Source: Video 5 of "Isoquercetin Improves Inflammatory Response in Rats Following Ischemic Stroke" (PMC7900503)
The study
The authors test the plant flavonoid isoquercetin in rat models of ischemic stroke: artery occlusion and reperfusion in living rats, and oxygen-glucose deprivation followed by reperfusion (OGD/R) in cultured neurons.

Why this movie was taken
It belongs to a time-lapse set following the morphology of primary cortical neurons from day 17–18 Sprague-Dawley rat embryos. The culture groups are control (no OGD/R), vehicle (6 h OGD, then 24 h reperfusion), and OGD/R with isoquercetin at 20, 40 or 80 µg/ml. The file has no descriptive caption or label; from the file order it is probably the 80 µg/ml group, but this is not certain. Single panel, greyscale transmitted light with a relief-like appearance; no fluorescent marker is described. The set covers 24 h after OGD; 287 frames would mean about 5 min per frame if this file spans all of it (inferred). No clock or scale bar is visible in the frames supplied.

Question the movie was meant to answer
What happens to the cell bodies and processes of the neurons over the period after OGD in this treatment group, and do the cells survive?

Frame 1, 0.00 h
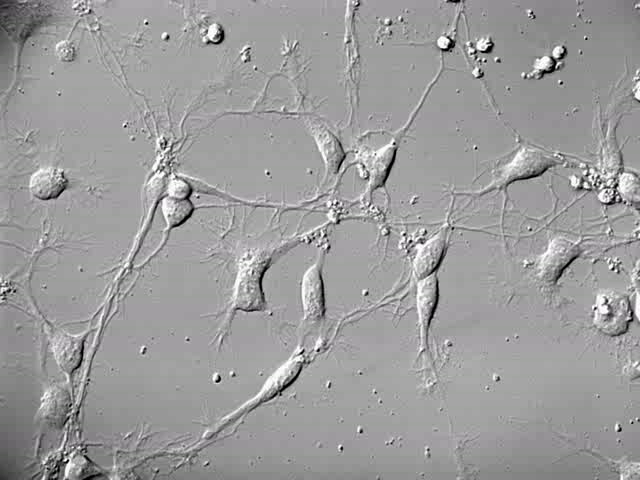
These are primary cortical neurons from embryonic rat, sparse enough that each soma and its neurites can be followed. Microtubule-filled neurites link the cells and actin-driven growth cones explore from the tips, while ATP from mitochondria powers the ion pumps that hold membrane potential and cell volume. OGD cuts that ATP supply; in other work, restored oxygen and glucose then bring oxidative stress, calcium overload and delayed death over hours. The movie asks whether neurons probably given isoquercetin at the highest dose keep their somata and processes through that window.

At the start most neurons are structurally intact. Their somata are spindle-shaped or polygonal, with smooth edges and no obvious swelling, and continuous neurites bundle into fascicles between them. Fine filopodia-like branches fringe many neurites, and several processes end in splayed tips, such as the one below the broad central neuron, so the cytoskeleton still supports outgrowth or exploration. Some damage is already present: clusters of small round vesicles, probably blebs or remnants of dead cells, sit at neurite junctions and against somata, and a few isolated cells are rounded. These could reflect OGD or ordinary dissociation losses; one frame cannot separate them, and intact shape does not yet prove survival.

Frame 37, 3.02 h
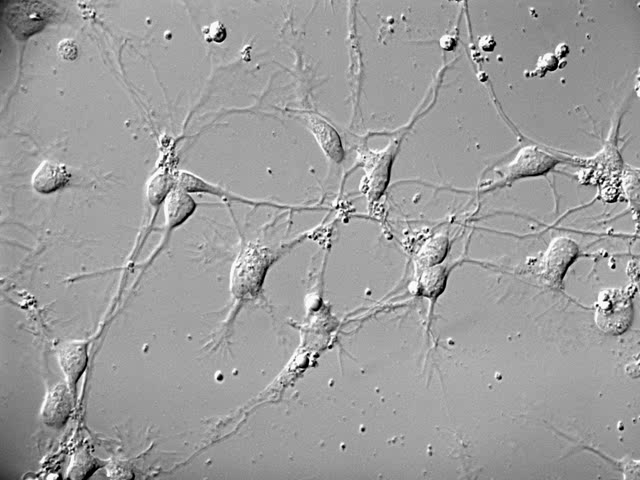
The culture now splits: most neurons keep remodelling, while two neighbours in the lower centre probably die, one after the other. The diagonal neuron first pulls its soma up toward the spindle-shaped neuron by 0.5 h, then shortens and turns refractile by about 0.7 h while its neighbour is still smooth. The spindle-shaped neuron then slides down onto it between about 1.2 and 1.5 h, a translocation that needs working microtubules and actomyosin, yet from about 1.6 h it shrinks too. By about 2.2 h both are low, granular bodies, each with a smooth round mass, and the diagonal neuron's thick process turns thin and rough. This collapse fits ATP failure and calcium-driven breakdown of the cytoskeleton; the round masses could be blebs or condensed nuclei, and no death marker distinguishes them.

Elsewhere, the lower of the stacked pair shortens and rounds against its partner. The round body beside it drifts in from the medium and settles there at about 0.7 h, so it is debris, not a bleb. That pair also sends a new process toward the neuron on its right, so it still supports outgrowth. The polygonal neuron rounds up and looks more vesicular, perhaps from stress, yet keeps its branched lower process. Most fascicles persist, so damage is local so far.

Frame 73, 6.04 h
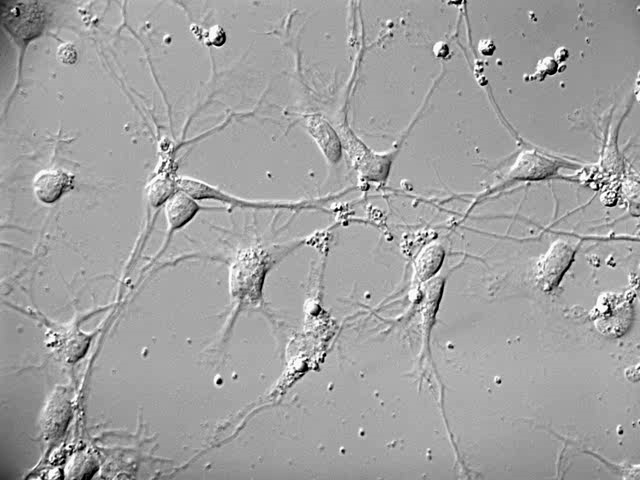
The surviving neurons are still reorganising their cytoskeleton, and the clearest case is the lower stacked neuron, whose rounding did not lead to collapse. Its short, branched process regrows along the line it held at the start, where a fine strand still runs to a growth cone from beyond the lower field edge. It advances slowly until about 4.7 h, then surges to meet that growth cone by about 5 h, while the soma stretches into a spindle. Growth along an existing strand suggests guidance by adhesion, with microtubule assembly and membrane delivery probably supplying the surge. Meanwhile its process toward the right-hand neuron withdraws.

The upper central neuron pulls away from the vesicle cluster beneath it and broadens toward the spindle-shaped neuron beside it, closing the gap between its processes by about 5 h. The lower-left neuron becomes multipolar. The isolated rounded cell, fringed with fine branches from the start, links briefly with the left-hand cluster between about 4.8 and 5.5 h and has let go by 6 h, so roundness alone did not mean death. The two collapsed neighbours stay granular and do not recover, which supports death. The polygonal neuron remains vesicular.

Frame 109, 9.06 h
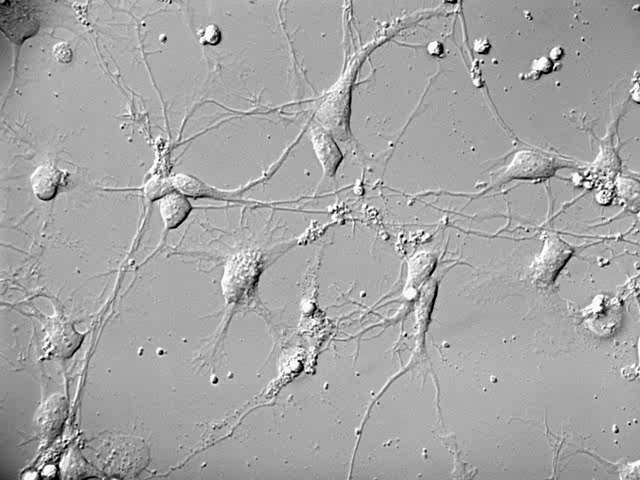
The surviving neurons are rerouting their processes and moving their somata, but another cell probably dies. At the lower-left field edge, a cell with a ridged, spread lamella swells into a vacuolated dome between about 6.1 and 6.3 h, drops flat by 6.5 h and remains a granular sheet. Swelling and then sudden flattening suggest loss of volume control and membrane rupture, as in necrosis, though no permeability dye confirms it.

The broad upper neuron extends its leading process, reaching the neurites beyond it by about 8 h, and hauls its soma up that process between 7.5 and 8.6 h, leaving its spindle-shaped neighbour below. This resembles the nucleokinesis of migrating neurons, probably driven by microtubule motors and actomyosin. By about 8 h a new branch from beside these two cells touches the left-hand neuron's fascicle, and its junction slides toward that neuron, leaving a thinner strand behind. This looks like zippering, in which adhesion between axon shafts competes with their tension (PMC5478281).

The lower stacked neuron switches its dominant process: from 6.5 h a sibling branch grows past the field edge and thickens, while the earlier long neurite thins and frays. The two collapsed neighbours fragment further, and the polygonal neuron stays vesicular but keeps its processes.

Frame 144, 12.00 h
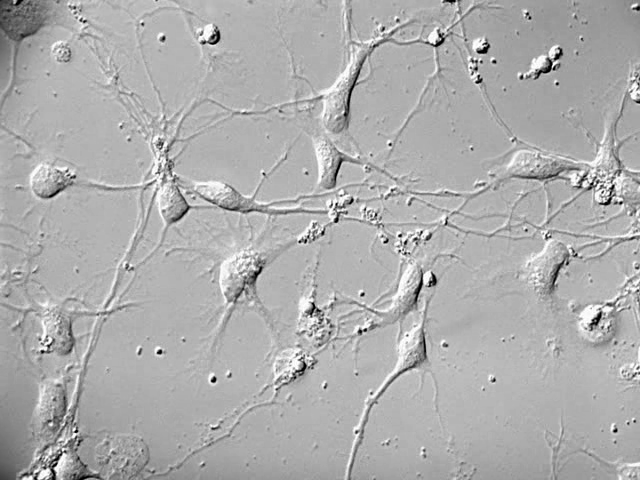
The surviving neurons are still migrating, and the stacked pair comes apart. The lower neuron moves its soma into the process it thickened earlier, clearing its partner by about 10.6 h and leaving a thin trailing strand. Its upper partner then elongates into its own lower-left process. Both again put process before soma, as in nucleokinesis. The attached round body stays with the upper neuron and crosses to its other side, so it is being carried on that cell's surface.

In the left-hand cluster, one soma likewise slides along its fascicle, mostly after 10.5 h, while the strand to the upper neuron thins and lets go by 12 h. The spindle-shaped neuron sprouts a side process that splays into a growth cone by about 10.6 h, meets the horizontal fascicle by 11.5 h, then thickens, probably as microtubules fill it. The upper neuron's advance stalls, and its soma drifts back.

The polygonal neuron's vesicles gather on one side, leaving smoother soma. Next to the right-hand neuron, a cell that was rounded and lumpy from the start draws its lumps into one refractile mass by about 11.5 h, so it may be dying. The two collapsed cells remain granular and do not recover.

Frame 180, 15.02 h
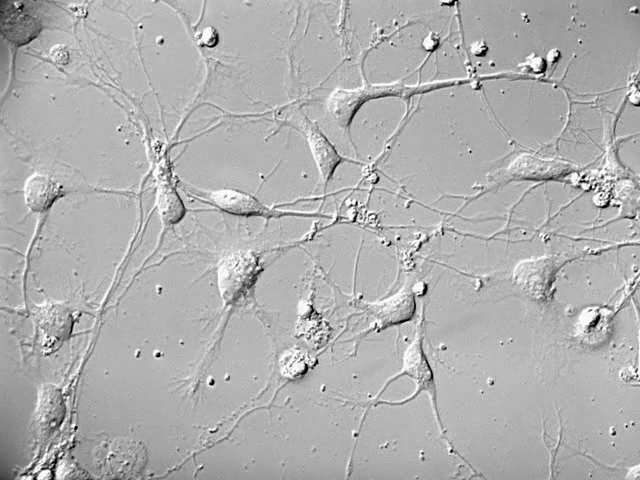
The upper neuron's stall now looks like a pause before a change of direction. Its branched process first sends an arm down to the fascicle by about 12.5–13 h, and the vesicle cluster there shifts up onto that arm, so the contact probably bears tension. From about 13.5 h another branch grows toward the right-hand cluster. It thickens quickly, and its forked tip nears that cluster by 15 h, while the older process to the field edge thins and the soma swings in line with the new one. Microtubules and membrane are probably being redirected into the favoured branch.

The lower stacked neuron switches again: its lower-right strand thickens and reaches the field edge while its former main process thins. Its upper partner bends into its left-hand process. From beside the multipolar neuron, a process grows up toward the isolated round cell from about 13.3 h, touches it by about 14 h and thickens steadily to 15 h, so the link gains support after contact.

The polygonal neuron, still vesicular, ends its lower process in a splayed growth cone, so vesiculation has not stopped outgrowth. The collapsed pair shows no recovery.

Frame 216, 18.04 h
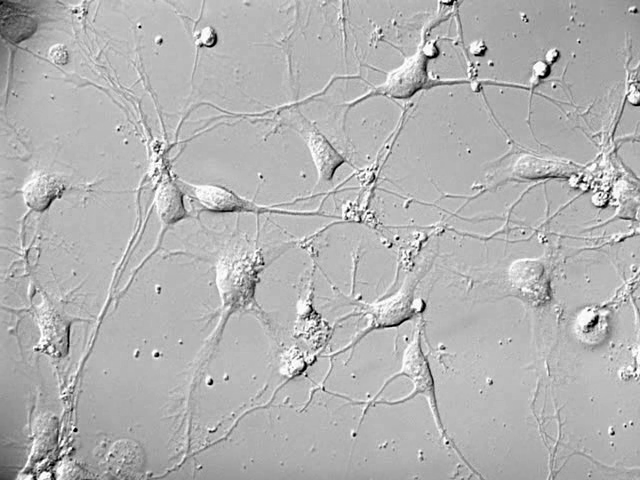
The upper neuron now moves its soma into the favoured branch, confirming the change of direction. The soma stretches along the branch from 15.5 h and reaches the fork by about 17 h, then tilts into an upward process that is thickening there. Its arm to the vesicle cluster thickens until about 16.5 h, then collapses to a thin, frayed strand by 17.5 h. The competing arm may have received cytoplasm and microtubules briefly before losing them; its contact alone did not capture the soma.

The polygonal neuron's growth cone resumes its advance after 17 h and reaches the long neurite below by 18 h, still with a vesicular soma, so vesiculation here is not a sign of imminent death. The right-hand neuron loses its thick lateral process and rounds up. A branched neurite from beyond the lower field edge grows up toward it, comes closest at about 16–17 h and draws back by 17.3 h, so no lasting new connection forms and the rounding may be stress. The isolated cell's links thin and fray. The collapsed pair compacts further without recovering.

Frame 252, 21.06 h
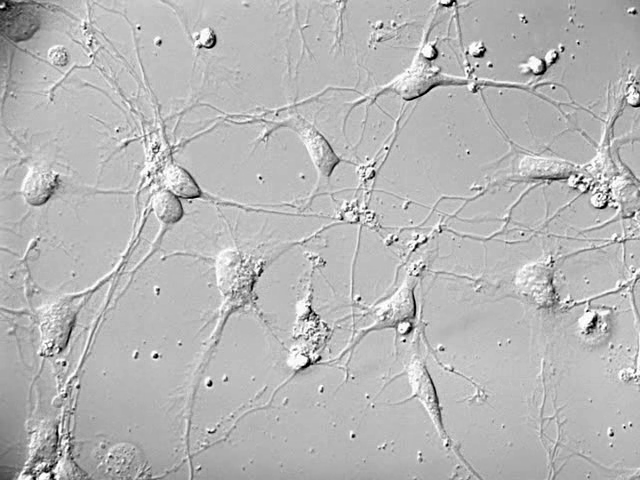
The surviving neurons are still choosing between processes, and the lower-left multipolar neuron shows this best. It probes with a fan of fine branches between about 19 and 20 h, then by 20.5 h one thick process joins the neighbouring fascicle and most of the fan is gone. Microtubules probably stabilise the branch that finds adhesive support. In contrast, the isolated round cell's link to the left-hand cluster is thick by 18.5 h, thins, recovers and thins again, so contact alone does not secure a process.

In that cluster, the outer soma glides into its partner by about 19.5 h and leaves a thinned strand. The lower stacked neuron loses its left branches, shifts into its lower-right process and sends out a new growth cone from about 20 h. The upper neuron's upward process thins while the one toward the right-hand cluster thickens, supporting that choice.

The polygonal neuron, still vesicular, extends past the long neurite. The right-hand neuron turns coarsely granular, probably stressed, though still connected. The collapsed pair does not recover.

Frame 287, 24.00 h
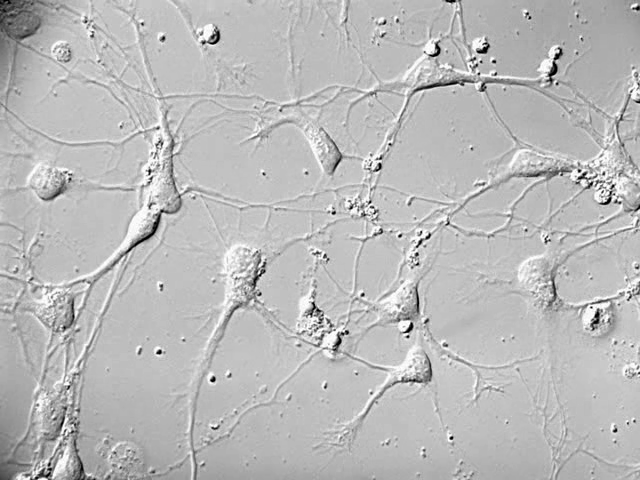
The surviving neurons are still moving somata and switching processes at 24 h. In the left-hand cluster, the upper of the two smooth somata turns as the lower-left fascicle thickens, overrides its partner from about 22.5 h and sits in that fascicle as a spindle by 24 h, again process before soma, probably microtubule- and actomyosin-driven.

The lower stacked neuron changes direction once more: its long lower-right process shrinks to a beaded strand, its soma shortens, and from about 23 h a new lower-left process thickens behind a splayed growth cone. The spindle-shaped neuron's downward process lengthens by about 22 h, then withdraws.

The polygonal neuron, still vesicular, becomes more compact and strengthens a side process that passes the collapsed pair and lines up with a process of the lower stacked neuron by 24 h. The right-hand neuron regains a smoother edge and stays connected, so its granularity did not herald collapse here. The collapsed pair never recovers; the diagonal neuron's remnant is displaced toward the stacked pair by about 22.4 h, probably dragged by the live neurites attached to it.

Most followed neurons thus keep their somata and active cytoskeletons, which supports survival; crediting isoquercetin needs matched vehicle fields and a death marker.

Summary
Neurons spend ATP on ion balance and on the microtubules and actomyosin that extend neurites and move somata. After OGD, stressed cells can fail within hours, while survivors keep remodelling. Here, the diagonal neuron shortened and turned refractile by about 0.7 h; its spindle-shaped neighbour slid onto it by about 1.5 h and collapsed between about 1.6 and 2.2 h. Their granular remains persisted to 24 h, so they probably died. A third cell, at the lower-left edge, swelled and fell flat between about 6.1 and 6.5 h.

Most other followed neurons stayed active. The upper central neuron followed its leading process (7.5–8.6 h), paused, grew another branch from 13.5 h and moved its soma along it from 15.5 h. The lower stacked neuron left its partner by 10.6 h and changed its dominant process repeatedly, again after 23 h. Left-cluster somata slid along fascicles, one overriding its partner from about 22.5 h. Fascicles joined, zippered and thinned throughout, so the network persisted by continual rebuilding. Process-first movement resembles nucleokinesis, probably driven by microtubule motors and actomyosin.

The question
Partly answered. Most followed neurons keep a soma and processes for 24 h, as comparing 0, 12 and 24 h shows; new growth cones near the end indicate living cells. The processes are replaced and redirected rather than preserved unchanged. Three cells probably die: the neighbouring pair, intact at 0 h and granular by 3 h, and the lower-left cell, a flat granular sheet from about 6.5 h. A cell beside the right-hand neuron, already rounded at 0 h, becomes refractile by about 11.5 h and may be a fourth.

The movie cannot show that isoquercetin protected them. In the second file of the set, probably the vehicle group, more cells become swollen or clumped and a chain of somata collapses, but some neurons stay active there too. That comparison is one field each, the groups are inferred, and no death marker is present.

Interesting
First, neurons repeatedly reverse their choice of process and their somata follow. Somata also glide along fascicles in the first file, probably the control, so the movement more likely belongs to immature cultured neurons than to injury or treatment; injury could still change its rate. Label microtubules, centrosomes and axon initial segments, inhibit myosin II or dynein, and track somata in all groups.

Second, the polygonal neuron becomes more vesicular by about 3 h, yet extends a long lower process by 24 h. The vesicles could be vacuoles, lysosomes, surface blebs or adherent debris; survival is likely, but their identity is unknown. Use LysoTracker, LC3 and a membrane dye, with propidium iodide to check integrity.

Third, two neighbours collapse in sequence: the diagonal neuron fails before their somata meet, and the other follows about an hour later, soon after settling on it. Injury might spread from the first cell, perhaps through gap junctions or released glutamate, but one pair could be coincidence. Score the delay between neighbouring deaths against contact in many fields, with calcium imaging, connexin blockers and NMDA-receptor antagonists.

